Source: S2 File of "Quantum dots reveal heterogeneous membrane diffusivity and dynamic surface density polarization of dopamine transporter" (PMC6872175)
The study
The authors label dopamine transporters (DAT) on the surface of live cultured cells with single quantum dots (Qdots) and track how they move in the plasma membrane, in several cell lines.

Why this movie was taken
It follows wild-type DAT in live N2A cells that also express free GFP, not fused to DAT, to outline the cell shape. DAT was labelled with a biotinylated cocaine analogue (IDT444), then with streptavidin Qdots emitting at 605 nm. No colour key is given; the grey image is presumably GFP and the yellow spots Qdots. The grey image looks the same in the first and last frames, so it may be a still. Qdots blink, and some may be stuck to the coverslip rather than bound to cells. Single panel, spinning disk confocal, focused at the membrane/coverslip interface; 10 Hz for 1 min (600 frames), playback 30 frames/s. Scale bar 10 µm; no clock printed.

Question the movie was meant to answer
Where on the cell surface are the tagged transporters, and how do they move over one minute?

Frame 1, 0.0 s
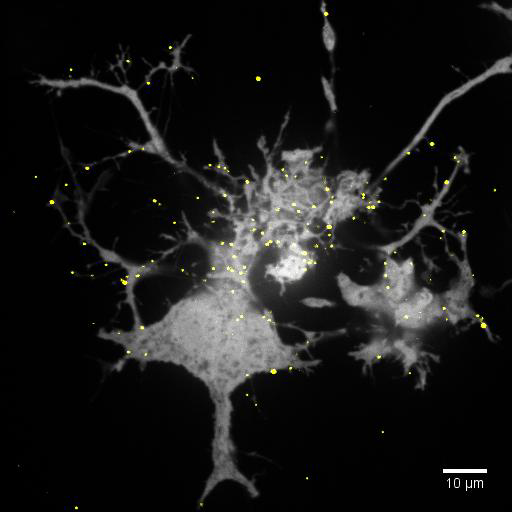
These N2A cells, a mouse neuroblastoma line, carry the dopamine transporter (DAT) in their plasma membrane. DAT is a twelve-pass protein that uses the sodium gradient, with chloride, to bring dopamine back into the cell, alternating between outward- and inward-facing shapes. Cocaine and its analogues bind from outside, so IDT444 hooks surface DAT and its biotin holds a streptavidin Qdot. Each Qdot should therefore report a tagged transporter, probably held outward-facing and inhibited, while free GFP fills the cytoplasm. The experiment asks whether these transporters diffuse freely, are confined, or stay in particular membrane domains.

The cells are spread and branched, with a broad cell body, long neurites, fine filopodia and a lacy, folded region. Tagged DAT is unevenly distributed: Qdots crowd the lacy region and dot neurites, filopodia and cell margins, but few lie over the flat cell body. In other cells DAT accumulates in filopodia, and needs its outward-facing shape to do so (PMC5511133), which would fit; a cocaine-like label could even favour it. However, the focus is at the coverslip, and Qdots may simply reach the tightly attached underside poorly. Qdots well away from GFP are probably stuck to glass, though some could sit on processes too thin to show, and the largest spots may be clusters. One frame cannot separate mobile from anchored transporters.

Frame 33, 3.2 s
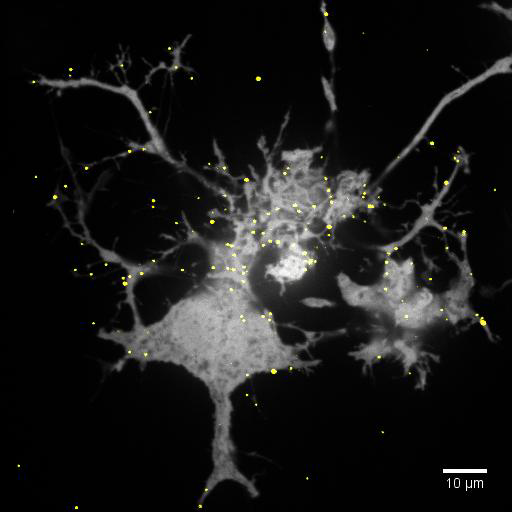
Some tagged transporters are moving in the membrane while others hold their place, so DAT looks heterogeneous in mobility. At the faint, flared fork that ends the outer left process, one bright Qdot stays within about half a micrometre for roughly a second and a half, then crosses from the outer point into the flare, ending about 1.4 µm away. The flare is several micrometres wide, so slow diffusion in a small sheet of membrane is more likely than movement along a narrow tube; a transporter cluster carried by actin could also explain it. The outline does not move with it, but if the GFP image is a still, motion of the process itself would be hidden. A bright Qdot at the margin of the cell body and several on bare glass stay fixed, so stage drift is not the cause.

Beyond the left neurite, a dim filopodium carries two Qdots, one by its tip and one partway along. In the GFP-free gap, one of a close pair shifts by over 1 µm relative to its partner, so at least one off-cell Qdot is not firmly stuck and may ride an unseen filopodium. Qdots that appear or vanish, including one on glass, most simply reflect blinking, not delivery or internalisation. The lacy region remains populated, although crowding there makes individual identities uncertain.

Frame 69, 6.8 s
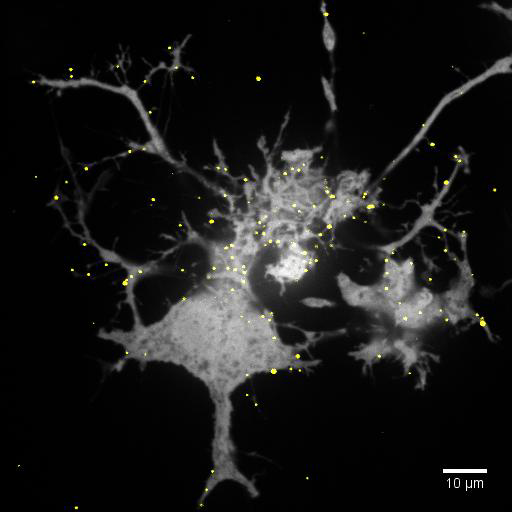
Most tagged DAT is restrained over these seconds, rattling within small neighbourhoods rather than crossing the cell. The Qdot that crossed into the flared fork of the outer process has now paused there, so its motion was not steady transport. At the tip of the right-hand branch, Qdots rearrange by under about 1 µm without leaving, suggesting DAT is held in that membrane.

One Qdot at the cell-body margin drifts slowly, drops out for about a second and reappears nearby, as a blinking Qdot on a confined transporter would. The bright one new to the lower margin probably also blinked on or came into focus. Along the long neurite Qdots now appear farther out, but a single one would have had to cover about 8 µm in roughly two seconds, so these are more likely different transporters.

On the dim filopodium beyond the left neurite, both Qdots shift about 0.6 µm in the same direction, toward or beyond its tip, within the first two seconds and then slow or stop. The filopodium may have moved under both, or each may have diffused; a still GFP image cannot tell. In the GFP-free gap, the dimmer partner shifts another micrometre or so in the last half-second.

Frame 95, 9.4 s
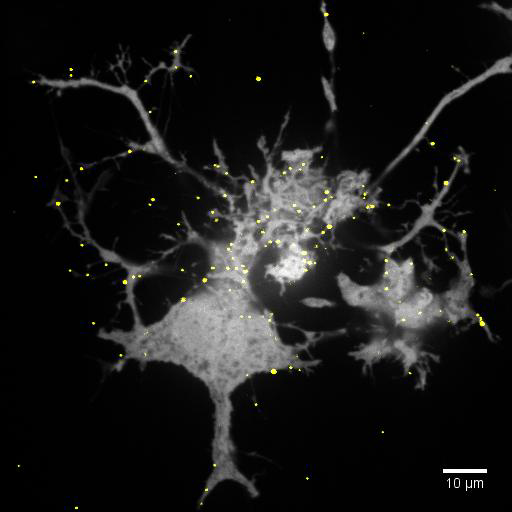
Several tagged transporters travel about a micrometre on thin processes while their neighbours stay put. The bright Qdot that had paused in the outer fork turns back, moving about 1.4 µm down the flare and roughly reversing its earlier direction, as a diffusing molecule would. On a nearby fine branch, one Qdot holds still for about a second, then slides roughly 1 µm outward, while another nearer the neurite does not move. A third shifts outward along the spiky lower-left margin, then slows.

These speeds, near 0.5 µm/s, exceed usual retrograde actin flow and the directions differ, which weakens my earlier idea of actin carrying them. Diffusion within a small area of membrane, or swaying of loosely attached filopodia that a still GFP image would hide, now seems more likely. On the dim filopodium beyond the left neurite, both Qdots largely hold.

A bright Qdot appears at the base of the lacy region and then shifts by under a micrometre, so it probably blinked on or entered focus. Net redistribution of DAT is not evident.

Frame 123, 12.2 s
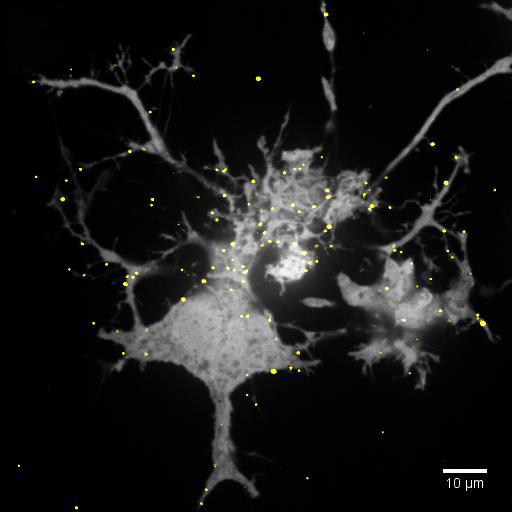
Tagged DAT still moves in short bouts, with no sign of transport toward any one part of the cell. The bright Qdot in the outer fork stays within about half a micrometre for about two seconds, then shifts roughly 1.4 µm back across the flare in the last second, its second change of direction. Repeated reversals with pauses fit diffusion with brief trapping better than carriage one way, although a swaying process remains possible.

On the dim filopodium beyond the left neurite, the Qdot nearer the base moves about 1 µm toward the tip while the one at the tip holds, so the filopodium is not simply sliding.

At the process next to the compact cell region on the right, Qdots appear 2–3 µm from those seen earlier along its edge. One may have slid there, but blinking breaks the track. Qdots on the long neurite also flash on at separate sites, so they do not show one transporter travelling.

Of two close Qdots over the cell body, near its right shoulder, one holds while the other swings in by about 1 µm and partly out again, so DAT can move there too. A Qdot strengthening at the body's right margin probably blinked on or came into focus. The lacy region stays populated despite local reshuffling.

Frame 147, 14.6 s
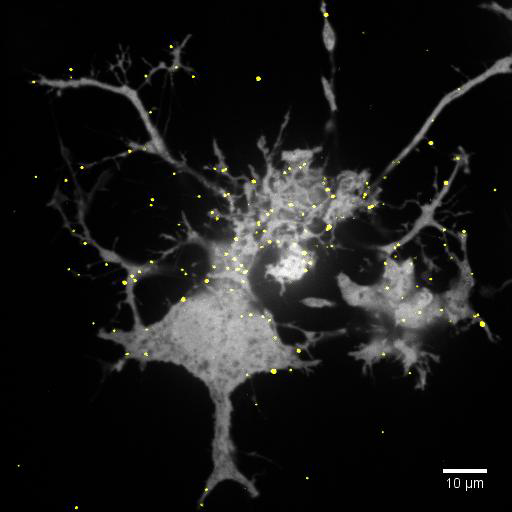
Tagged DAT continues to make short excursions inside local membrane neighbourhoods. The bright Qdot in the outer fork moves about 1.5 µm to the far corner of the flare, dims sharply within a few tenths of a second, flickers faintly for about another half-second and is gone by the end. Blinking or the membrane lifting out of focus explains this more simply than endocytosis, since an internalised Qdot would keep glowing, though it too could leave focus. The flickering fade does not settle whether it was one Qdot or a small cluster. The Qdot now farther down that process lies over 6 µm away, so it is probably another transporter.

On the dim filopodium beyond the left neurite, the inner Qdot gains about another micrometre toward the tip, where its partner still holds.

Over the cell body, the mobile one of the close pair ends nearly 1 µm farther from its held partner. Two Qdots along the body's left margin shift by similar distances in opposite directions, which suggests diffusion or separate membrane movements rather than a common flow. The pair in the GFP-free gap now stays fixed. The lacy region remains populated, with no clear net redistribution.

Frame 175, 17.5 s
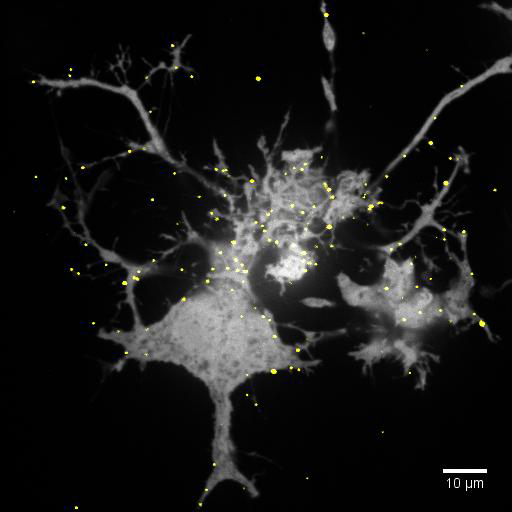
Tagged DAT at the right shoulder of the cell body is now clearly mobile next to a transporter that looks held. One of the close pair moves about 2 µm over about 3 s, in small steps visible throughout, leaving the flat body for a dimmer notch at its edge, while its partner stays within a fraction of a micrometre. Their contrast argues against movement of the whole membrane sheet. Slow diffusion, with the partner trapped or stuck through its Qdot to the glass, would explain it, although one fairly straight path cannot exclude directed motion.

On the filopodium beyond the left neurite, the Qdot that has been working outward steps back by about 1 µm, then recovers most of it. Such a reversal argues against steady carriage to the tip.

On the outer process, a bright Qdot is again present near the fork, close to where the earlier one was lost. This supports blinking or return to focus. The Qdot farther down is all but lost, but covering the roughly 6 µm between them so quickly is unlikely.

One member of the GFP-free pair drops out, and new Qdots below the cell body and on its lower neurite probably blinked on. The lacy region stays populated, with no clear redistribution.

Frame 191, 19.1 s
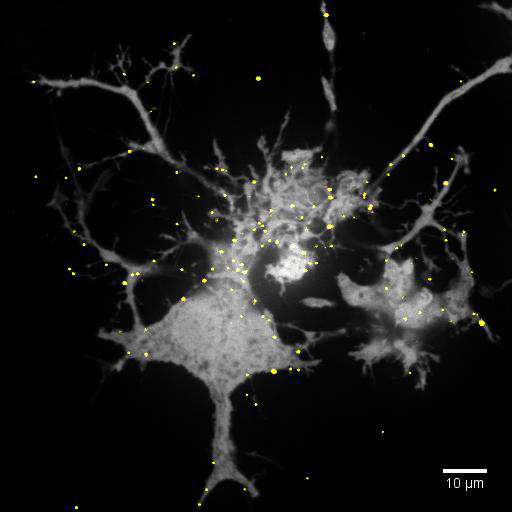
Tagged DAT keeps making short, individual movements. On the filopodium beyond the left neurite, the outward-moving Qdot covers a final micrometre and joins its partner by the tip, which shifts much less. Since about 2 s it has gone some 4.5 µm along the visible filopodium, with pauses and a back-step. Diffusion along a thin membrane tube could do this, though so long a net outward run leaves room for some directed movement.

In the outer fork, the bright Qdot fades after about a second, and another lights up about 6 µm farther down before the first is lost. Both are visible together, so they are two transporters, as I suspected, and blinking rather than travel explains their alternation.

On the fine branch nearby, one Qdot slides outward by about 0.8 µm in small steps while its neighbour nearer the neurite holds still. This fits slow diffusion along a narrow membrane tube, although movement of the branch's far end remains possible.

In the GFP-free gap, the missing partner returns beside the other and stays, as expected of a blinking Qdot that is not moving. The lacy region remains populated.

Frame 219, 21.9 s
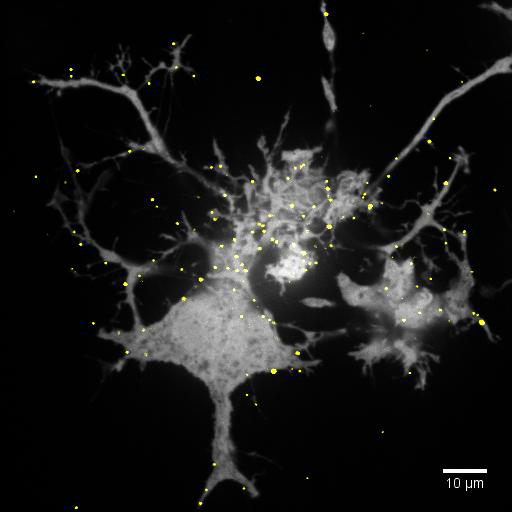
Tagged DAT still moves by short, local steps, each transporter on its own schedule. At the upper edge of the cell body, one bright Qdot creeps about 0.8 µm over the interval while a neighbour lower on the margin holds still. A Qdot on the outer left process shifts a similar distance in small increments. This fits slow or hindered diffusion, although such short paths cannot rule out local membrane movement.

In the GFP-free gap, the dimmer partner stays put for about a second, then shifts nearly 1 µm from its fixed neighbour and holds there. It is therefore not stuck to the glass. The Qdot's own linkage to DAT is only nanometres long, so a micrometre shift points to a membrane strand too thin to show.

On the long right neurite, Qdots are lost from some sites and appear at others, so blinking breaks the tracks there. The two that light up beside the upper left neurite, and the one lost from the body's right margin, need not mean delivery or endocytosis. The lacy region remains populated, with no clear redistribution.

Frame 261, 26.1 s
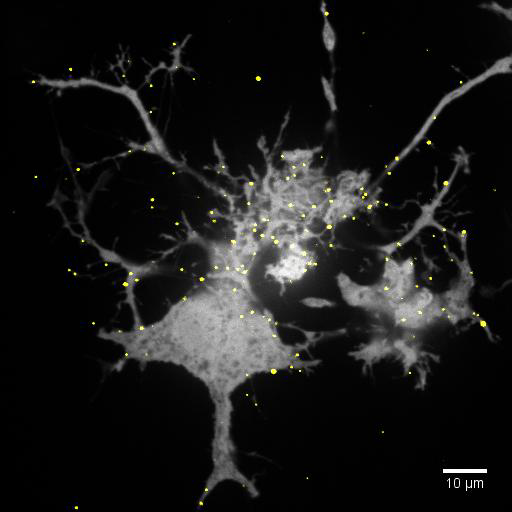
Tagged DAT is still exploring small membrane neighbourhoods. At the junction of the left neurite, one transporter creeps about 1 µm while a newly lit neighbour less than 2 µm away stays put, so movement of the neurite itself is unlikely. At the tip of the filopodium beyond that neurite, two Qdots close from nearly 2 µm apart to under 1 µm, then separate again, which fits independent wandering better than lasting association or pulling in one direction.

At the shoulder of the cell body, the stationary member of the earlier pair still holds. The mobile Qdot, by now about 4 µm from it beyond the dim notch, fades, is faint or invisible for a few tenths of a second in the notch, and a Qdot brightens about 2.5 µm nearer the stationary one within a second. Only one is ever visible and it passes through intermediate positions, so a fast return by one transporter, dimmed while in the notch, seems likelier than two Qdots blinking in turn.

In the GFP-free gap, the dimmer partner swings about 1 µm around its fixed neighbour, then pauses at a similar distance, which strengthens the case for an unseen membrane strand. The lacy region reshuffles locally without clear redistribution.

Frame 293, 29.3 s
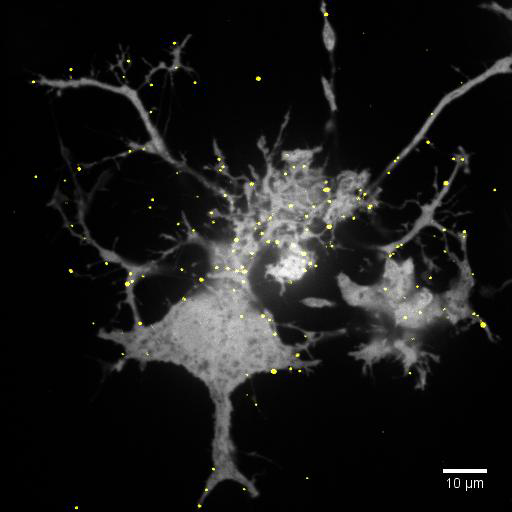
A tagged transporter makes its fastest clear run yet at the shoulder of the cell body. The Qdot near the stationary one barely moves for about 0.7 s, then covers close to 2 µm toward the right margin in about 1.3 s, in small steps, and stops beside a Qdot that was already there. The stationary one still holds, so the whole membrane is not shifting. At about 1.5 µm/s the run is quick, but it is short and ends in a halt. A burst of freer diffusion followed by trapping would explain it; brief directed movement remains possible. By the end the two Qdots at the margin overlap, so its identity may be lost from here.

At the tip of the filopodium beyond the left neurite, the two Qdots come together again and share one brighter spot for over a second. Overlap in so small an area is likely, although blinking of one is possible.

Qdots lighting up at the right branch tip and on the lower neurite probably blinked on. The lacy region reshuffles locally and the GFP-free pair shifts by under half a micrometre, with no clear net redistribution.

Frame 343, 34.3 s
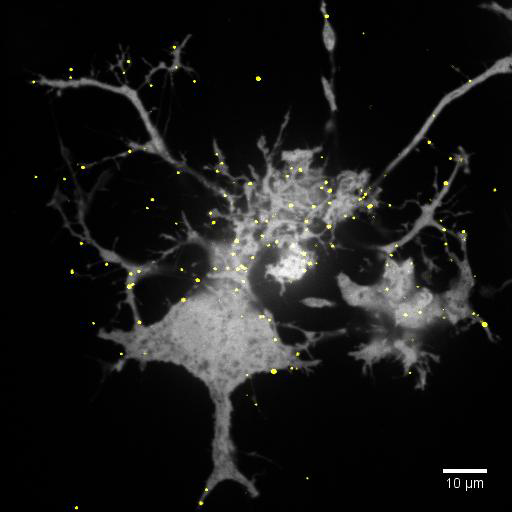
Tagged DAT keeps moving back and forth within short stretches of membrane. On the fine branch, the transporter that earlier slid outward creeps about 0.9 µm back toward the neurite while its neighbour holds still. This reversal favours diffusion along a narrow tube over one-way transport, although swaying of the branch's far end remains possible.

At the right margin of the cell body, the two overlapping Qdots part around 32 s: one sits about 1 µm back toward the body for over a second, then a spot is again present at the margin. The transporter that made the earlier run has probably not been locked in place, but overlap hides which Qdot moved. One lower on that margin creeps just over 1 µm along it. The stationary Qdot on the body is nearly lost by the end, most simply by blinking.

At the tip of the filopodium beyond the left neurite, the two Qdots stay unresolved as one spot, which drifts by about half a micrometre. Either both remain crowded in the tip or one is dark; no separation is seen. In the GFP-free gap, the dimmer partner shifts by under 1 µm beside its fixed neighbour. The lacy region reshuffles locally, without clear redistribution.

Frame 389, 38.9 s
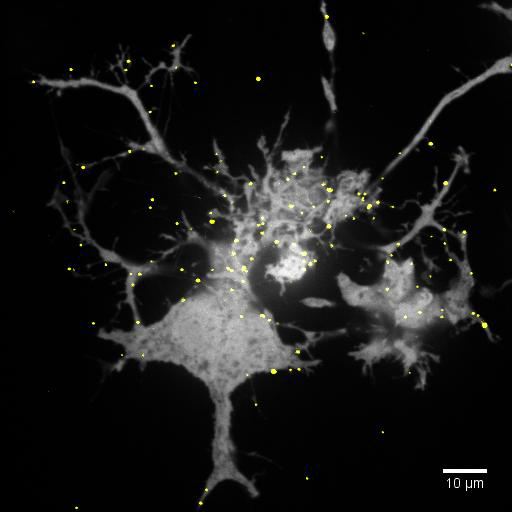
Tagged DAT still divides into held and locally wandering transporters, and the held one on the cell body shows that blinking, not trafficking, interrupted its track. The stationary Qdot that was nearly lost at 34.3 s is bright again within a second at the same spot and stays there. This is expected of a blinking Qdot on a trapped transporter, or one stuck to the glass. Another over the body's lower left brightens, moves under half a micrometre or so and fades.

At the left neurite junction, one Qdot drifts about 1 µm outward, then returns, which favours confined diffusion over directed transport. The bright spot just below it, made of closely spaced Qdots, becomes a single dimmer one; separation or blinking could explain this, and crowding hides which. On the fine branch, both transporters now hold still, so the outer one is again pausing.

At the tip of the filopodium beyond the left neurite, the single spot resolves into two Qdots about 1 µm apart, so both transporters had probably stayed in the tip. In the GFP-free gap, the dimmer partner swings about 0.7 µm around its fixed neighbour, as movement on an unseen strand would allow. The lacy region remains populated, without clear redistribution.

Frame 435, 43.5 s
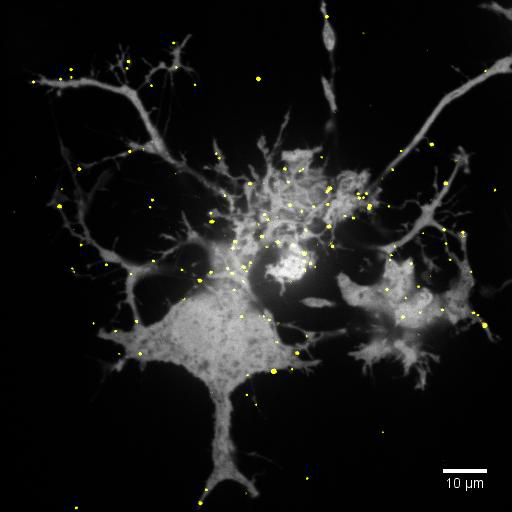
The transporter on the left fine branch is moving again. It shows that tagged DAT can shuttle along a thin process without being carried steadily one way. It holds for about two seconds, then slides roughly 1 µm outward, reversing its return at 34.3 s, while its neighbour nearer the neurite stays put. Pauses and reversals fit diffusion along a narrow membrane tube with brief trapping, although swaying of the branch's far end remains possible.

At the outer process, one Qdot shifts more than 1 µm toward the fork and dims, while a faint one near the fork moves outward and becomes bright. These are probably separate transporters at changing brightness or focus.

At the left neurite junction, most of the close Qdots disappear and one remains, which looks like blinking rather than endocytosis. The stationary Qdot on the cell body still holds, and the GFP-free pair now barely shifts. The lacy region remains populated, without clear redistribution.

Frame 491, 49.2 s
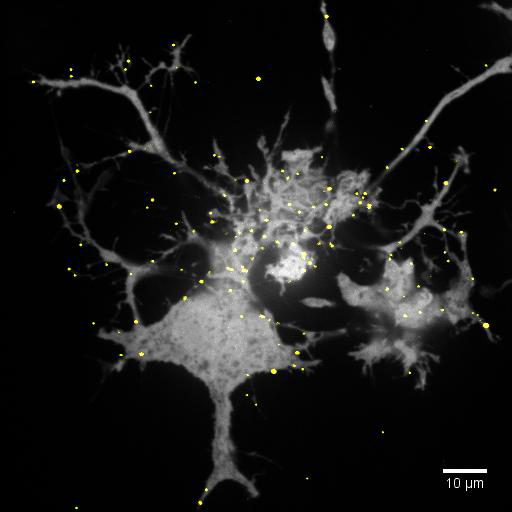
A transporter at the outer left process shows that moves there reverse. The Qdot that had come toward the fork by 43.5 s goes back the way it came, about 2 µm over roughly 4 s, then nearly stops. The bright Qdot at the fork's base meanwhile swings by about 1 µm within its own small area and dims briefly around 46.4 s. Their separate paths argue against the whole process sliding. Hindered diffusion fits, although swaying of a fine side branch could contribute. On the fine branch, the outer transporter gains about another 0.9 µm outward in the first two seconds, then mostly holds, while its neighbour nearer the neurite does not move.

At the tip of the filopodium beyond the left neurite, the two Qdots separate, merge into one spot, then part again to nearly 2 µm. This repeat encounter supports two independent transporters or Qdots sharing a small area, rather than lasting association.

The Qdot at the cell body's upper edge and one on the upper left neurite brighten in place, so they blinked on or came into focus. The stationary Qdot on the cell body holds, the GFP-free partner shifts about 0.6 µm, and the lacy region shows no clear redistribution.

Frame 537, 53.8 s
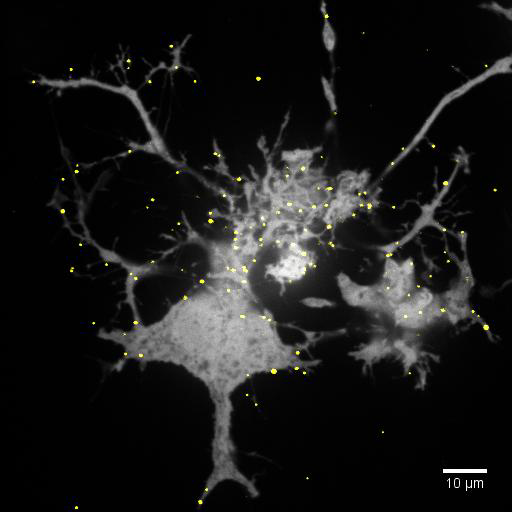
A transporter at the left edge of the lacy region makes a longer excursion than most of its neighbours. After a small inward shift, it moves about 2.5 µm outward in successive small steps from 50.0 s, leaving the projection it sat on and following a thin strand that links it to the next, while nearby Qdots on projections largely hold. Diffusion along this strand would fit. A moving strand could also carry it, and one path cannot exclude directed motion.

At the cell body's lower-left margin, another transporter moves about 1.6 µm toward a nearly fixed neighbour, then reverses by roughly 0.6 µm, as expected of confined diffusion. At the tip of the filopodium beyond the left neurite, the two Qdots draw together from nearly 2 µm, share one spot around 52–53 s and are then barely resolved, another encounter within their small shared area.

In the GFP-free gap, the dimmer partner disappears twice and returns to nearly the same place, so it blinks while otherwise quiet. The Qdot new to the left neurite junction probably also blinked on. The held Qdot on the cell body stays put, and DAT shows no clear net redistribution.

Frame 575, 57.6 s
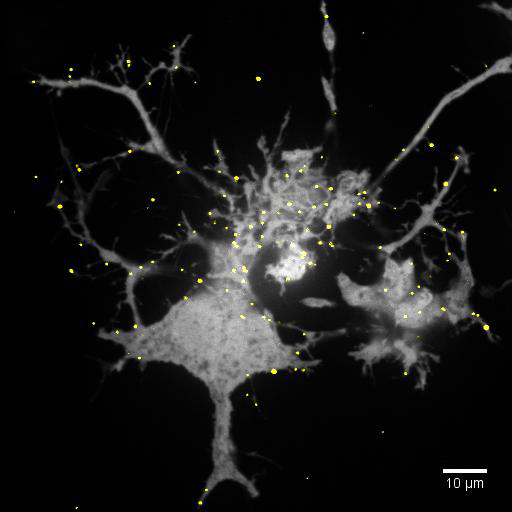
Tagged DAT at the left neurite junction wanders locally and blinks, and no transporter is seen to leave. The Qdot that lit up there by 53.8 s jitters by under a micrometre until about 55 s, drifts roughly 1.5 µm to the neurite's edge by 57.0 s, then fades almost in place. A second Qdot about 2.7 µm away, across the junction, has already been lit for over a second and brightens as the first fades. Both are visible together, so these are two transporters, not one fast step. Their neighbour stays fixed throughout, so the junction itself is probably not sliding.

In the outer left fork, a transporter holds, then shifts about 1.2 µm. At the tip of the filopodium beyond the left neurite, the two Qdots part by about 1.6 µm and merge again, another passing encounter.

The held Qdot on the cell body and the GFP-free pair barely move. DAT remains concentrated in the lacy region, with no clear net redistribution.

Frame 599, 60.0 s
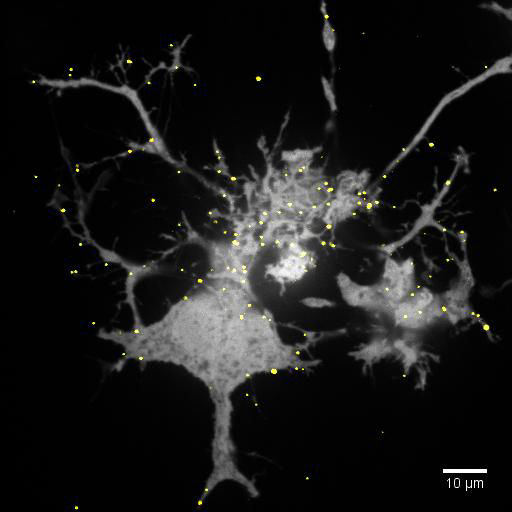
Tagged DAT ends the minute as it began, with mobile and held transporters side by side. In the outer left fork, the bright Qdot stays put until about 58.4 s, then creeps roughly 1.2 µm back toward where it sat before its last move, another reversal after a pause. At the base of the upper left neurite's side branch, a faint Qdot appears at 59.2 s, and a brighter one then sits about 2 µm away on the neurite. That could be a quick slide, or two Qdots blinking.

At the left neurite junction, the first Qdot flickers back beside the second, nearly 3 µm apart, which confirms that they are separate; then the first is lost and the second dims while their neighbour stays fixed. At the tip of the filopodium beyond that neurite, the two Qdots part again to under 1 µm, and the GFP-free partner goes dark, probably blinking.

DAT stays concentrated in the lacy region. Over the minute, local, hindered diffusion with occasional longer runs fits best; neither net transport nor internalisation is evident.

